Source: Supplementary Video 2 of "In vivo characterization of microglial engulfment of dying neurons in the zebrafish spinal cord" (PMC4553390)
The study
The authors aim a 405 nm UV laser at the cell body of single spinal neurons in living, anaesthetised zebrafish (2-5 days post fertilization), then film the neurons and, in other movies, the microglia around them.

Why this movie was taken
It is part of the characterization of the laser method. The fish carries two transgenes. mnx1:mKO2-CAAX labels motor neurons (red). ubiq:secAnnexinV-mVenus (yellow) is a secreted Annexin V made throughout the fish; it binds phosphatidylserine, a lipid normally kept on the inner side of the plasma membrane, when it is exposed on the outer side. Microglia are not labelled. The laser was aimed at the soma of one red motor neuron; the target is not marked in the frames supplied, and it is not stated whether the first frame precedes the laser. Single panel, both colours merged; confocal stacks in this study were usually shown as maximum projections. 4 min per frame, about 2 h, 31 frames. No clock or scale bar is visible in the frames supplied.

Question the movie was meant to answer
After the laser is aimed at one motor neuron, do its shape and the Annexin V signal change, and if so when and where?

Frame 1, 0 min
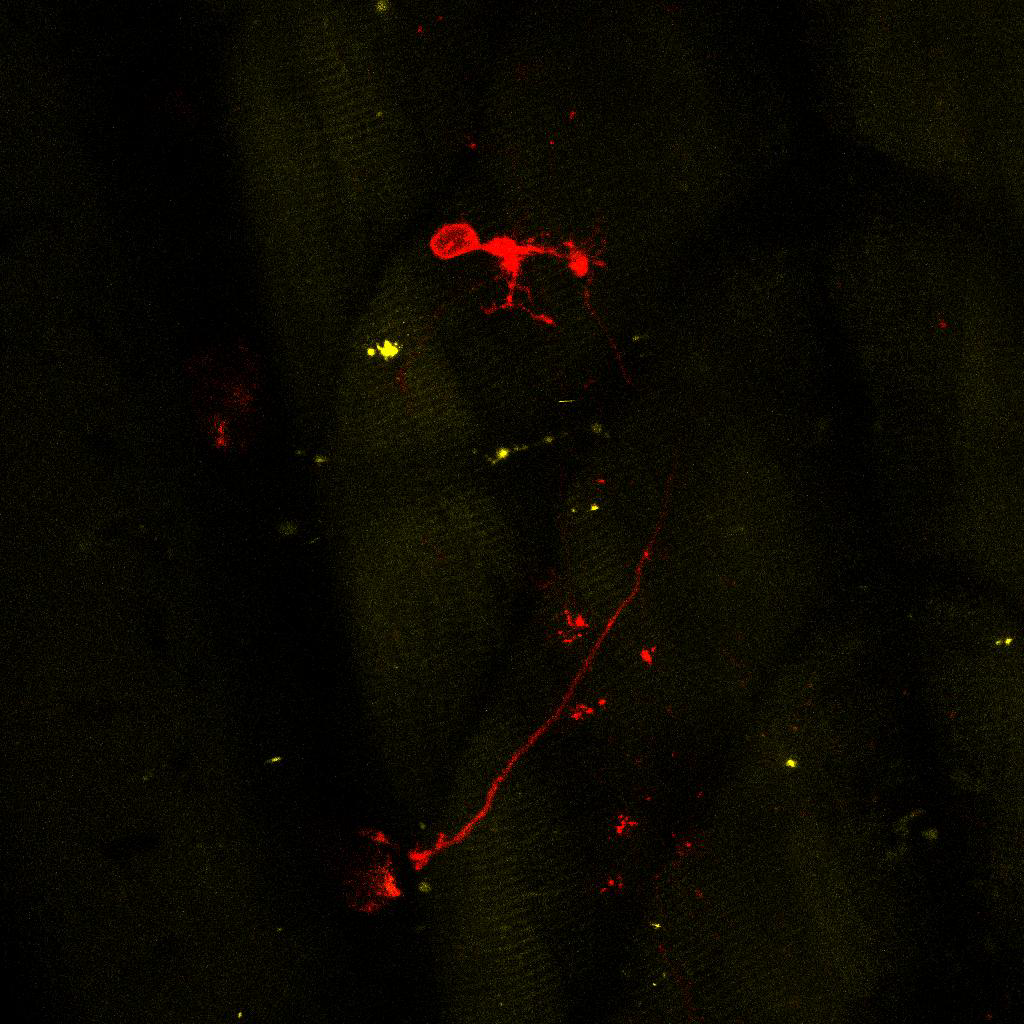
A spinal motor neuron sits in the cord with its cell body, a short branched arbor that is probably dendritic, and an axon that runs out to muscle. The mKO2-CAAX marker is anchored in membranes by its lipid tail, so it outlines the soma around a dimmer interior and traces fine processes. The thin axon leaves the arbor, fades, and a long process continues in line with it among faintly striated muscle fibres; it is probably the same axon, passing partly out of the imaged depth. Small labelled clusters nearby are probably terminal branches on muscle.

In a healthy neuron, ATP-driven flippases hold phosphatidylserine on the inner leaflet. In apoptosis, caspases inactivate flippases and activate scramblases, exposing the lipid to secreted Annexin V and to phagocytes. A ruptured membrane would also let Annexin V reach the inner leaflet, so binding alone does not prove apoptosis. The experiment asks whether UV damage to one soma leads to such exposure, and whether it starts there or in the neurites.

At present the neuron looks intact: its soma is smooth, its processes are continuous where visible, and no Annexin V decorates it. The bright Annexin V clumps already present lie off this cell, probably on unrelated debris or dying cells, and serve as a baseline.

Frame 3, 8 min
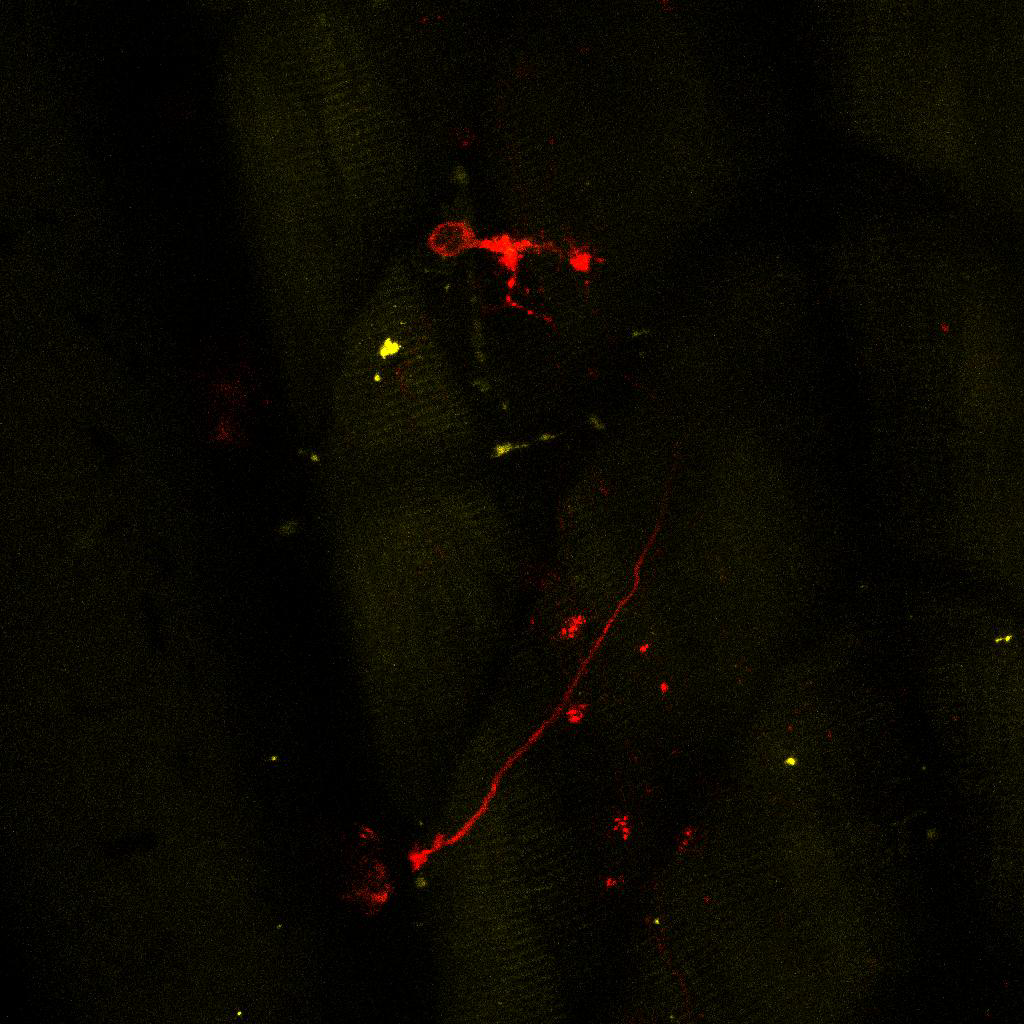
The motor neuron has been hit, and both its shape and its membrane are already changing. By 4 min the soma keeps only about a quarter of its mKO2-CAAX signal while the adjoining arbor loses far less. This suggests that the UV pulse fell between 0 and 4 min and bleached the marker locally, so 0 min was probably before the laser; in the study's GFP ablation movie the damaged soma also dims between the first two frames, beside an unaffected neighbour, and then partly refills.

By 8 min the soma rim is brighter again, probably as unbleached marker diffuses in from the arbor. The soma itself has not measurably shrunk. The first shape change is in the fine dendrites, which thin into beads and lose side branches, probably as calcium and ion overload disrupts the cytoskeleton. The thin proximal axon fades from view, though a focus shift could contribute; the distal axon remains continuous.

Annexin V is undetected on the neuron at 4 min but at 8 min a first faint signal lies on the soma rim and along the neighbouring neurite. Phosphatidylserine exposure, or Annexin V entry, therefore begins within minutes of the damage. A faint Annexin V streak also crosses beside the soma, just visible at 4 min, and at 8 min a partial ring and a small body against the soma are labelled. None follows this cell's mKO2 outline, so they are probably unlabelled neighbours damaged by the same beam.

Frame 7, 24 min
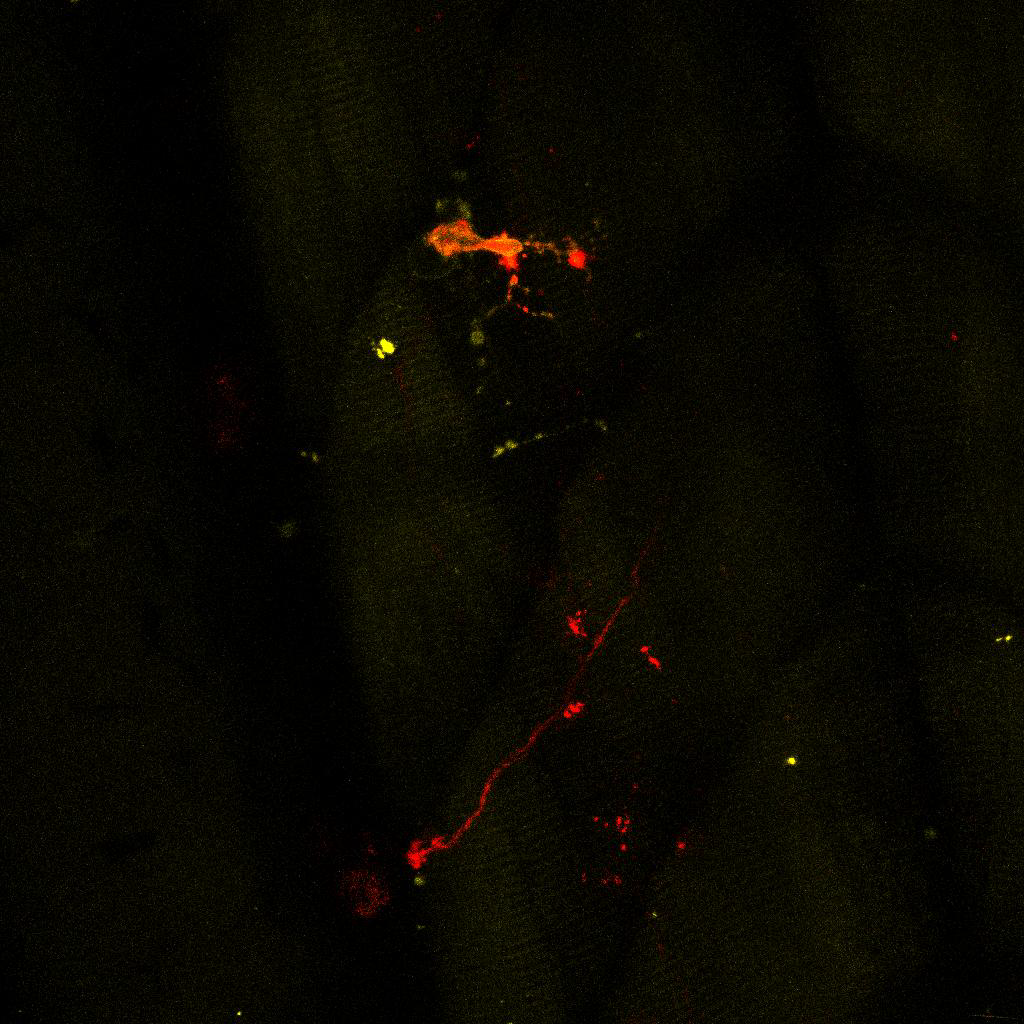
The motor neuron now clearly exposes phosphatidylserine across its soma and nearest neurite. The signal first seen at 8 min is plain on both by 12 min, then climbs steadily to 24 min with no sudden step. The finer, beaded dendrites follow at a lower level, from about 16 min. The swollen arbor tip remains mostly mKO2, and the distal axon has no detectable Annexin V, although its marker thins and fades. The change therefore appears to spread outward from the injury.

The soma keeps its size but loses its smooth, hollow outline and becomes irregular. Exposure this soon is fast for classical caspase-driven apoptosis, so calcium-activated scramblases and ATP-starved flippases are likely contributors. A leaky membrane admitting Annexin V remains possible, and the gradual rise does not separate the two.

The streak noted at 8 min has broken into round beads by 12 min, and the Annexin V ring against the soma is now complete. These may be damaged unlabelled neighbours, but from 16 min a thin twig seems to link the uppermost bead to the dendrite, so some could belong to this neuron after all.

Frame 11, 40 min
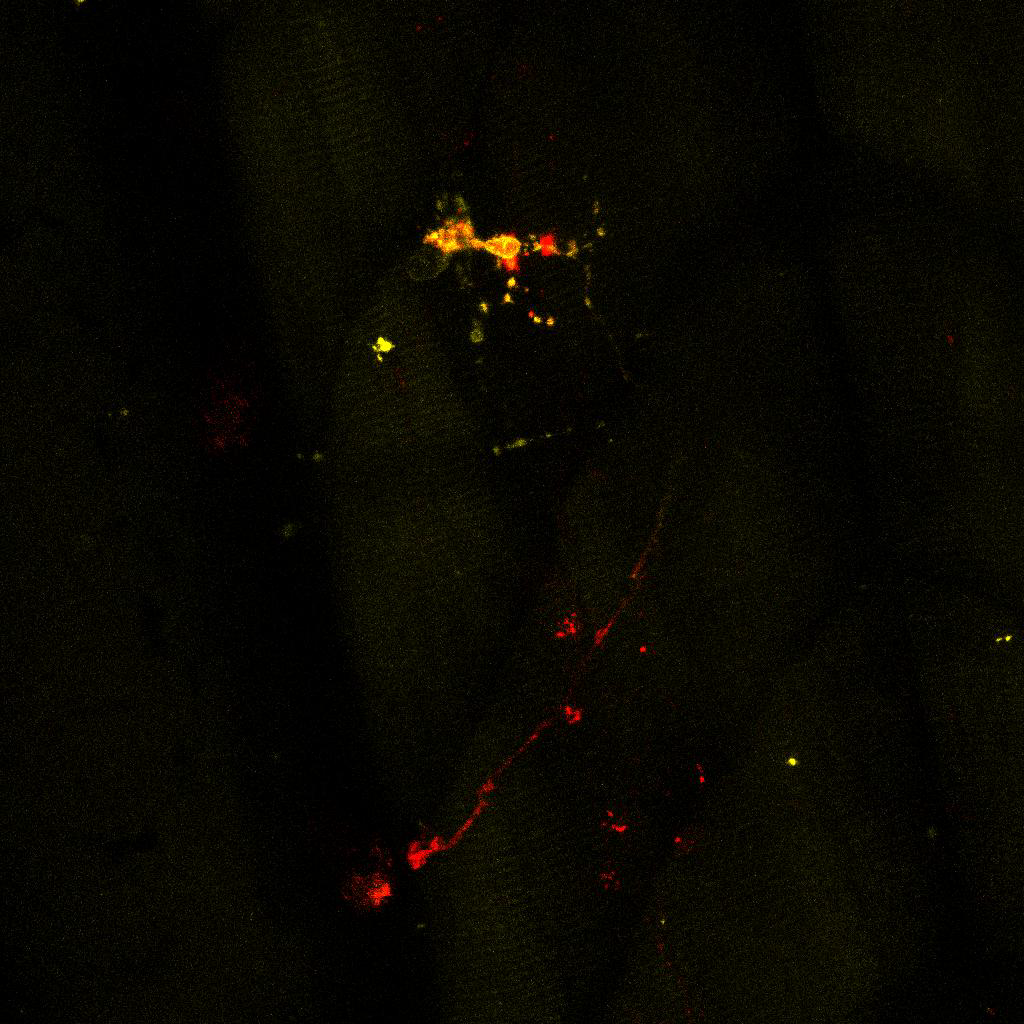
The motor neuron is now breaking up, and phosphatidylserine exposure is reaching its axon. From 28 to 40 min, Annexin V intensifies on an increasingly lumpy soma, and the adjoining neurite swells into a round body with an Annexin V rim, as expected for labelled surface membrane. The dendrites separate into Annexin V-positive beads, probably after cytoskeletal collapse. The twig noted earlier joins this fragmentation, so it was probably part of this neuron.

At 40 min, a faint beaded Annexin V line runs from the arbor toward the axon, whose proximal visible stretch also gains a trace of signal. The more distal axon remains mKO2 only but becomes thinner and more uneven. This favours a front moving away from the soma, possibly as calcium overload or energy failure spreads.

The mKO2-only arbor tip shifts steadily somaward, perhaps by retraction; engulfment by an unlabelled phagocyte is possible but cannot be seen.

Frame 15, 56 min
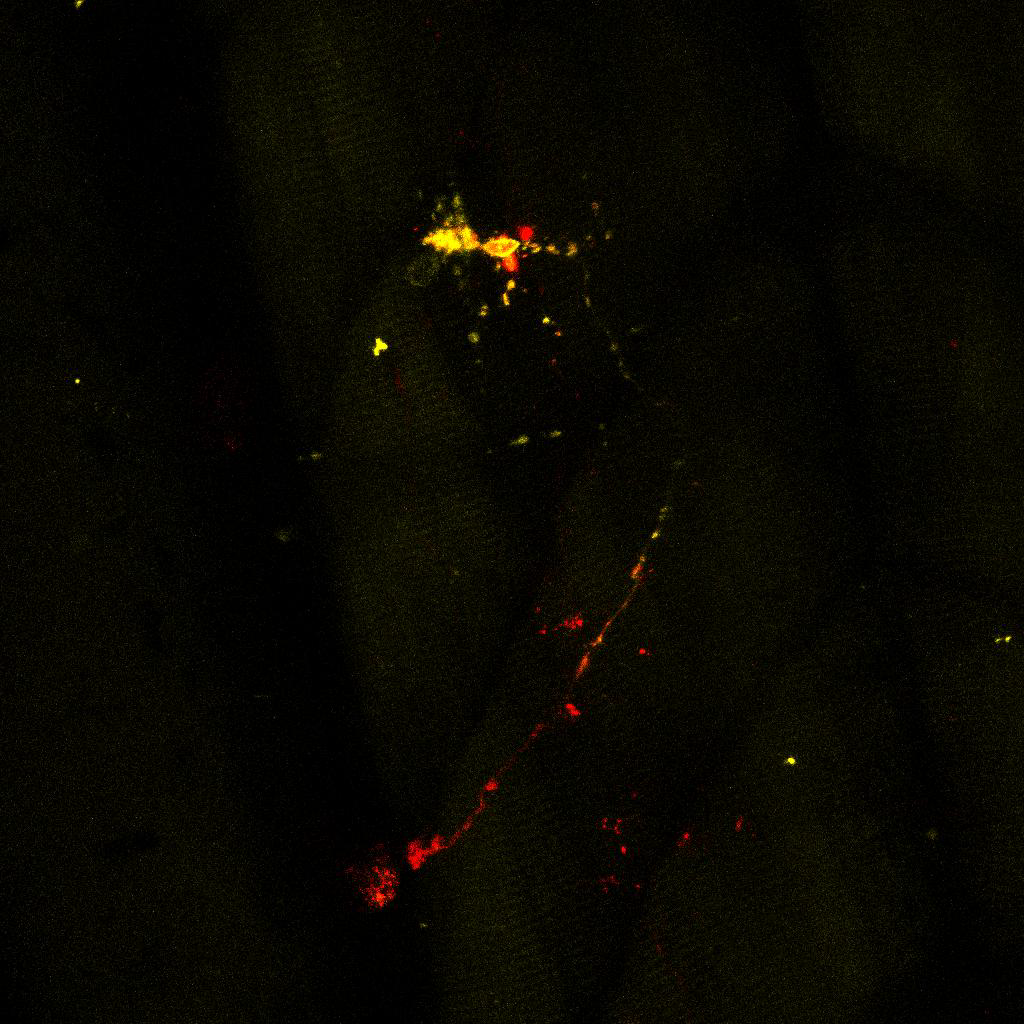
The motor neuron's phosphatidylserine exposure is now advancing down its axon. Annexin V fills in a row of beads from the arbor outward, nearly bridging the gap to the muscle-level axon and strengthening the case that this is one cell's axon. Along the muscle, Annexin V first marks the proximal stretch, then from 48 to 56 min reaches swellings farther out. Beyond a small side cluster the axon stays mKO2 only, as do its terminals, though it is thin and uneven there.

This ordered spread suggests a signal travelling from the soma, probably calcium entry or energy loss, rather than simultaneous failure of the whole axon. Lateral diffusion of exposed lipid could contribute. Beading accompanies exposure, so swelling and membrane change are probably linked.

Annexin V also intensifies on the collapsed soma. The mKO2-only clump keeps moving somaward and slips off the line of beads, which stay put; this weakens simple retraction and makes transport inside an unlabelled phagocyte more plausible, though unproven.

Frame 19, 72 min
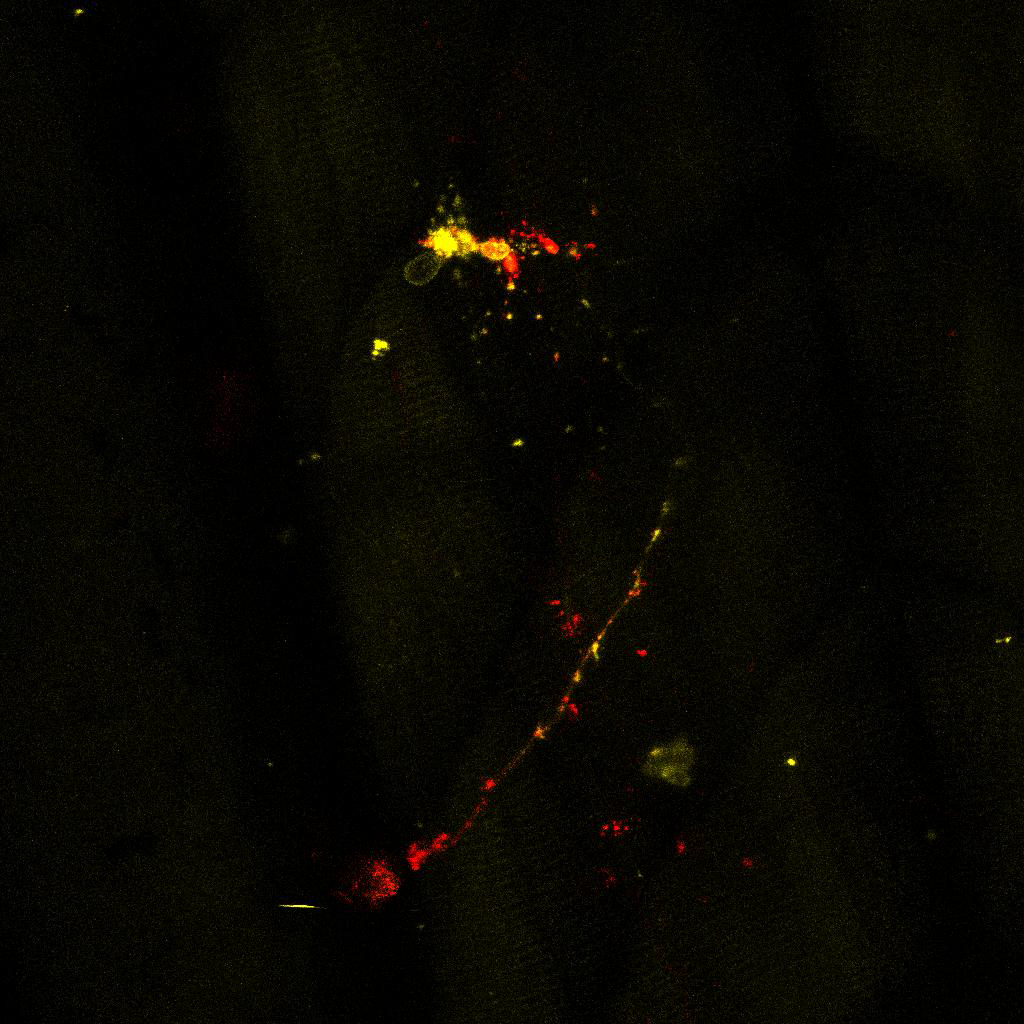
The motor neuron's phosphatidylserine exposure keeps moving down its axon in order. Between 56 and 72 min, Annexin V brightens on successive axonal swellings and passes the side cluster where it had stopped; the farthest stretch and terminals remain mKO2 only. The labelled axon still looks largely continuous, so exposure precedes visible fragmentation there, consistent with a slowly spreading calcium or energy failure.

Nearer the soma, breakdown has become removal or dispersal: several Annexin V beads on dendrites and the proximal axon fade or disappear, while the neurite swelling rounds up. The mKO2-only clump reverses, moving away from the soma from 64 min and breaking into granules among the former beads. This further weakens simple retraction. A phagocyte could be carrying fragments, with acidity dimming mVenus more than mKO2, but none is visible.

The smooth Annexin V ring beside the soma sharpens without mKO2; it may be a damaged neighbour or a bleb of bleached membrane.

A separate Annexin V-positive body also appears off the axon among the muscle fibres, faint at 64 min and several times brighter by 72. Nothing was detectable there before. It is about the size of a cell and has bright spots within it, so it is probably a cell of unknown type that has begun to expose phosphatidylserine or take up the label; no link to this neuron is seen.

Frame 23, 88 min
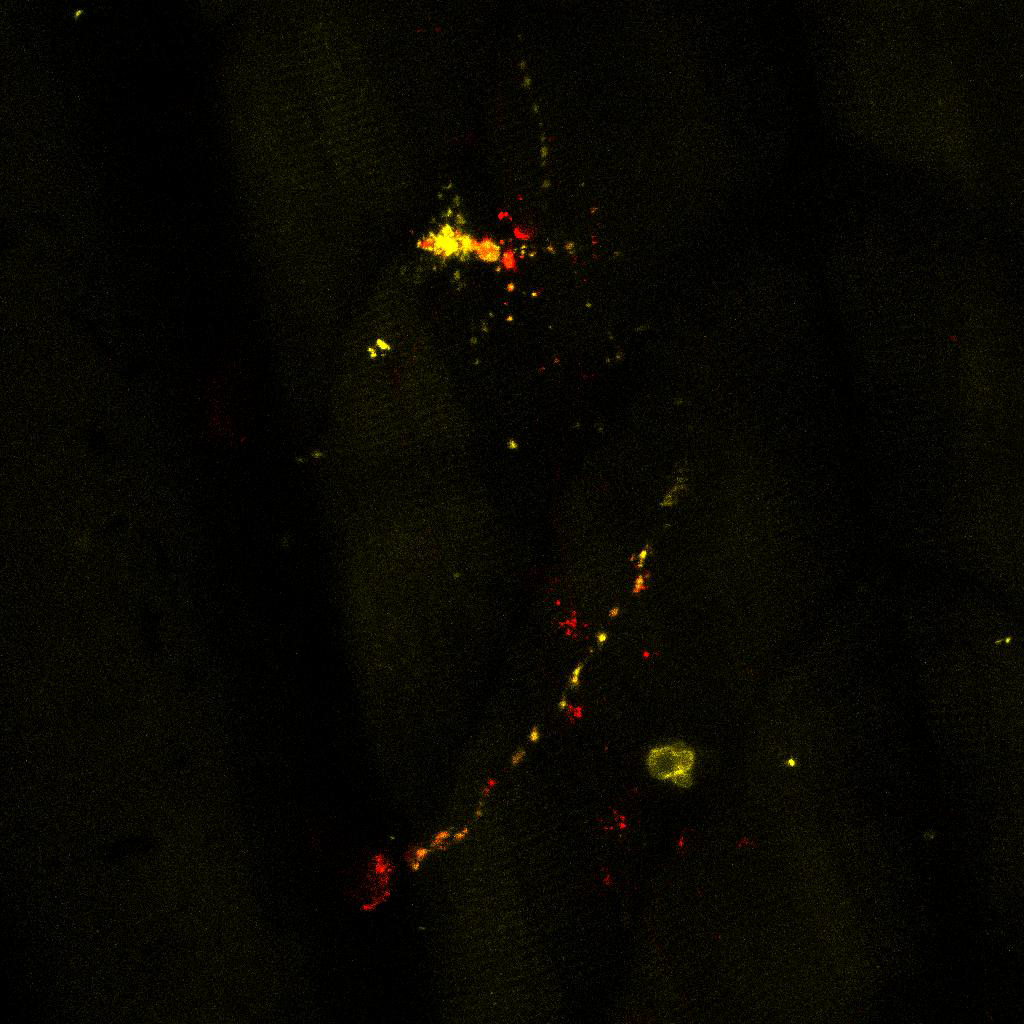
The motor neuron's axon now breaks apart, and phosphatidylserine exposure reaches its far end in the same minutes. Annexin V had advanced step by step over the proximal two-thirds of the muscle-level axon but gains little ground from 72 to 80 min. At 84 min the whole last stretch, including the swollen end at the muscle edge, becomes positive almost at once and is brighter by 88. One swelling along it stays mKO2 only, so exposure is not uniform. The patch beyond the axon's end and the side clusters also stay mKO2 only.

The axon is still mostly continuous at 80 min, beads along its length at 84 and has gaps by 88. Proximally, exposure therefore came well before breakage, but at the far end the two coincide, which suggests a threshold step across the remaining axon rather than only a creeping front. In cultured axons the processes are separable: cut axons kept without free calcium stay intact yet still expose phosphatidylserine, and blocking mitochondrial ATP synthesis exposes it while most axons remain intact [PMC6214901]. Energy loss may thus drive exposure here, and calcium-activated proteases the breakage, but neither is measured.

Near the soma, an mKO2-only clump moves outward until 80 min, then similar material lies closer to the soma at 84. If it is the same material, this back-and-forth favours carriage by an unseen phagocyte. The Annexin V ring fades and breaks up, so that body collapsed or was removed. A new line of Annexin V beads beyond the arbor, lacking mKO2, may be a neighbour's neurite or a dim branch of this neuron.

The off-axon Annexin V-positive cell brightens further, becomes angular by 80 to 84 min with blunt projections, then rounds up by 88 around a darker compartment, possibly a nucleus or a large vacuole.

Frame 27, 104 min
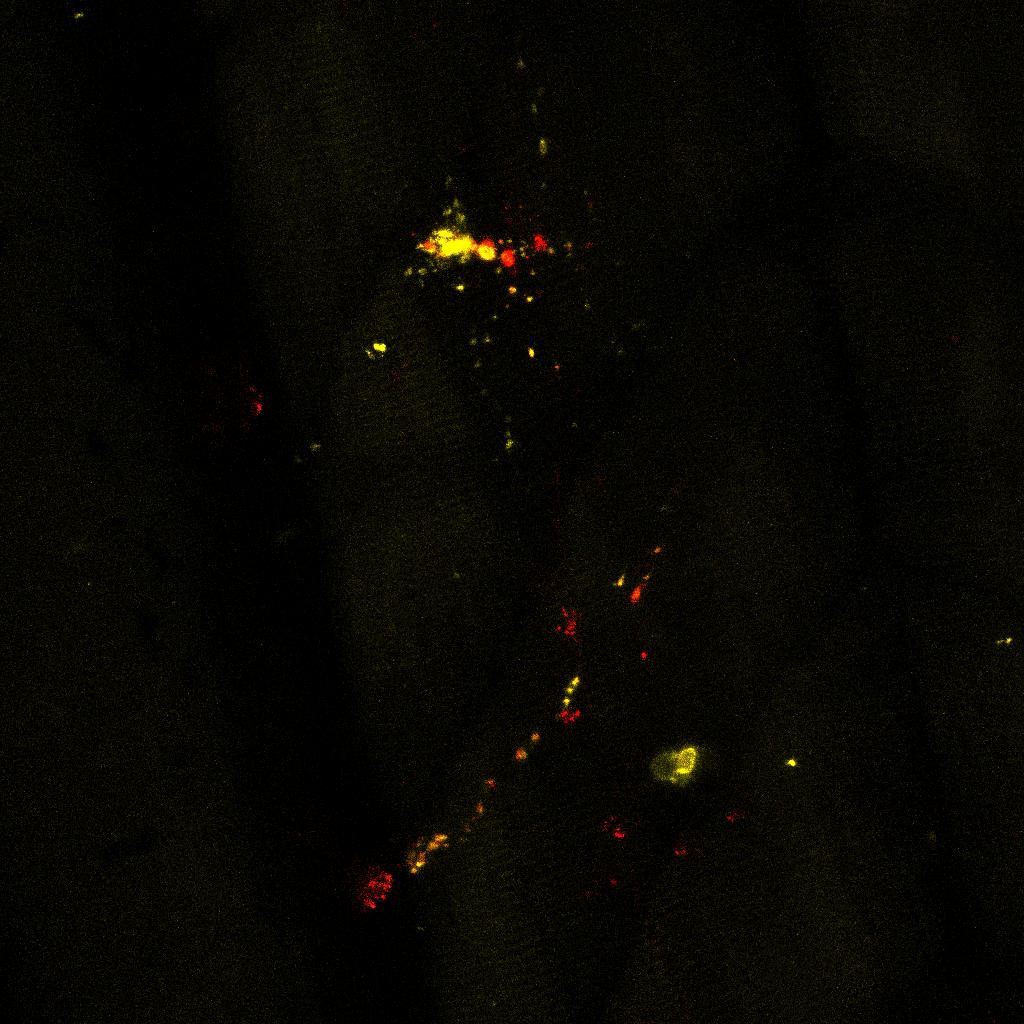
The motor neuron's axon has gone from fragmenting to being cleared or dispersed. Gaps widen between its Annexin V-positive beads, and the most proximal stretch on the muscle nearly vanishes by 104 min. A mid-axon bead becomes a short curved string at 100 min and is gone at 104, when a similar piece lies farther up, slightly off the axon's line. If it is the same piece, something moved it, perhaps an unseen phagocyte.

Several remaining fragments now show more mKO2 relative to Annexin V. Acidification after engulfment could dim mVenus, but Annexin V may also simply detach.

The swollen axon end stays Annexin V-bright, while the patch just beyond it and the side clusters still lack Annexin V and persist as granules. Breaks in the axon may have stopped the spreading signal, or these structures belong to another cell. The patch changes brightness about threefold between neighbouring frames, as it did before the damage reached the axon, so its changes do not report degeneration and calling it this cell's terminal is less secure.

Near the soma, the neurite swelling compacts, gains Annexin V and comes to rest against the soma, while nearby mKO2-only pieces keep rearranging. The off-axon Annexin V-positive cell becomes brighter on one side but keeps its darker rounded compartment, with little change in total signal; it may be dying independently or be a phagocyte holding labelled debris.

